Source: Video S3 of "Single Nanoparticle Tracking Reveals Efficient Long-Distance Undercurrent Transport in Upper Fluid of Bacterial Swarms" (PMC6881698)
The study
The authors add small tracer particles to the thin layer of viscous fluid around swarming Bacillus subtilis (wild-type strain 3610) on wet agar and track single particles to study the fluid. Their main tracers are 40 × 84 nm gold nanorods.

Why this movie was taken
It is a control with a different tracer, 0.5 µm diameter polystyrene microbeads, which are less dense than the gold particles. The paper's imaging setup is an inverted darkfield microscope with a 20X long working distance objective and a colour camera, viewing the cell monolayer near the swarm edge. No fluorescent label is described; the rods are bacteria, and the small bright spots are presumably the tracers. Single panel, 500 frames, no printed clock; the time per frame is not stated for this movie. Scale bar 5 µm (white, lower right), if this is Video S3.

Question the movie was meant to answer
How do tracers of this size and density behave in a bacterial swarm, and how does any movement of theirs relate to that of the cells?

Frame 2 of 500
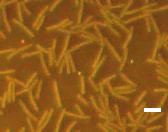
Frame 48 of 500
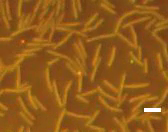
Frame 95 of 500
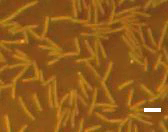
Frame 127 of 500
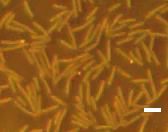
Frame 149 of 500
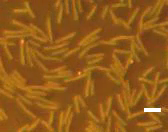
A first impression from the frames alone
The beads lack thermal jitter as well as advection, so they are mechanically held. The frames show all three spots keeping their sites and mutual spacing to about 0.1 µm while rods moving up to about 0.5 µm per frame stream past. It is established that a free 0.5 µm sphere in a water-like liquid diffuses at roughly 1 µm²/s, and floating at a clean fluid interface reduces this only modestly. Inference: if the cells swim at ordinary swarm speeds of tens of µm/s, 500 frames last many seconds and a free floating bead should wander by micrometres. 'Less dense, so it floats' therefore does not explain the stillness. It needs a surface film that is very viscous or solid-like (perhaps surfactin or polymer), contact-line pinning, or beads stuck to the agar. If the film is the cause, these beads are a passive rheometer for the swarm's upper surface.

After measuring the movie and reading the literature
Beads in a bacterial swarm are stuck
In one movie of a bacterial swarm, all three plastic beads stay within 0.36 µm of their sites for 500 frames, and the two cleanest are far stiller than a freely floating bead should be, so something seems to hold them, but the movie cannot say whether that is the liquid's upper surface or the agar underneath.

What this movie cannot show comes first: bead height was never measured, no film was perturbed, and there is no second bead movie. The cause of the stillness is therefore untested.

The stillness itself is real. Rod-shaped bacteria stream through the field while 3 of 3 beads keep their sites. Scatter is about 30 nm for two beads and 55-82 nm for the third, which cells overlap most. I added artificial spots of equal brightness to the same frames to learn what the tracker can see. Motionless ones reproduce the plateau of the two clean beads, and spots diffusing at 0.001 µm²/s or more stand clearly apart. At the stated 60 frames per second, those 2 of 3 beads diffuse below a few ten-thousandths of a µm²/s, against about 1 for a free bead in water (established). Some measurements lean the other way: bead 1 shifts by 19 +/- 5 nm, bead 2's longest-lag MSD is slightly raised, and bead 3's plateau is above the static control, so slight bounded rocking remains possible. None approaches free diffusion.

The inference that the beads are held follows. The slower nanorod diffusion reported over killed swarms, 0.08 µm²/s, would still predict about 0.01 for such a bead (inference), although a nanorod I tracked in that control movie moved tenfold faster than reported.

The source paper already calls the beads 'almost motionless' and says they 'adhere' to the air/liquid surface. Could they be on the agar instead? In Video S4, 4 gold spheres are localised, but only 1 of the 4 is as still as the clean beads; the others wander more, one increasingly. Rods look bright in S3 and S4 and dark in S1, and ridge strength and motion-intensity measures agree, but ridge counts, texture correlation and cell contrast do not group S3 with S4. Lighting could differ. Published upper-surface tracers on B. subtilis swarms move, which argues against a rigid film; the authors' own placement argues for the surface. I leave agar and film near even. Cell overlap with bead sites resembles control sites, which gives no side.

The nearest paper is the source itself; next is PMC4613199, where beads above a B. subtilis swarm flow. What is left as new is a numerical limit for 2 beads and a caution about their location. The rheometer idea needs focus stepping and a surfactin-deficient strain. Interest is low to modest.

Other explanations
1. Solid-like or very viscous upper film (the reader's film case; near the authors' 'adhere on the air/liquid surface'): about 40%. For: authors' statement; E. coli upper surface reported stationary. Against: MgO reported superdiffusive on the B. subtilis upper surface, submicron beads over a B. subtilis swarm moving at 6.7 µm/s; E. coli particles still diffused over about 4 µm². Untested here.
2. Contact-line or capillary pinning: about 5%. On a fluid film it need not fix a bead in the laboratory frame (inference). Untested.
3. Free floating in a viscous upper fluid: about 3%. Nanorods over killed swarms have D = 0.08 µm²/s; size scaling gives about 0.01 for the bead (inference), which the tracker would see. Against that scaling: one nanorod in S5 gave D about 0.8-0.9 with its 5 µm bar and 60 fps, tenfold the paper's value. Thin-film drag rises strongly only when film thickness nears bead radius.
4. Dirt in a conjugate plane, or hot pixels: about 5%. Three-channel, PSF-sized spots argue against hot pixels; dirt cannot be tested because the field is never shifted.
5. Frame interval too short: about 2%. Rods cross many micrometres and the pattern correlation falls to 0.06 by 80 frames. The interval itself is not printed, and S5 failed as an independent check of timing.

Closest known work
PMC6881698 (source; opened, passages and full supplement text): nearest. Same movie, same stillness and adhesion claim. Left as new: only a numerical diffusion limit for 2 of 3 beads and a note that the movie does not establish bead height.
PMC4613199 (opened, passages): submicron beads about 15 µm above B. subtilis swarm cells move at mean 6.7 µm/s; it says beads in E. coli colonies are immobilised at the upper surface. Similar tracer and same species, opposite behaviour.
Zhang, Turner and Berg 2010 (not opened; id tried was not in the open collection; known through): E. coli upper surface stationary, particles diffusing locally.
Be'er and Harshey 2011 (not opened; through): MgO superdiffusive on the B. subtilis upper surface.
PMC5995853 (opened, passages): theory of drag on a colloid at the surface of a thin film.
PMC6419441 (opened, keyword search only): no passage on stationary surfaces returned beyond a reference.

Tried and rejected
Shared stage drift, hot pixels, repeated frames: rejected. Cell-free frames only: 33, 49 and 9 frames, too few for long-lag MSD, though scatter fell to 13-30 nm. Rod crossing: uninformative on height. Contrast sign: five measures tried after the fact (skewness and cell contrast; texture and motion-intensity correlation; ridge strength and count); they disagree, so I give contrast little weight. The excess lag-1 MSD may be compression and colour noise absent from injected spots; not proven. S5 as a clock failed: one nanorod, D tenfold above the paper. My first draft gave the gold MSDs as about 0.0045-0.05 and called them the same signature; at 400 frames one reaches 0.124, so that is corrected here and the agar probability lowered.

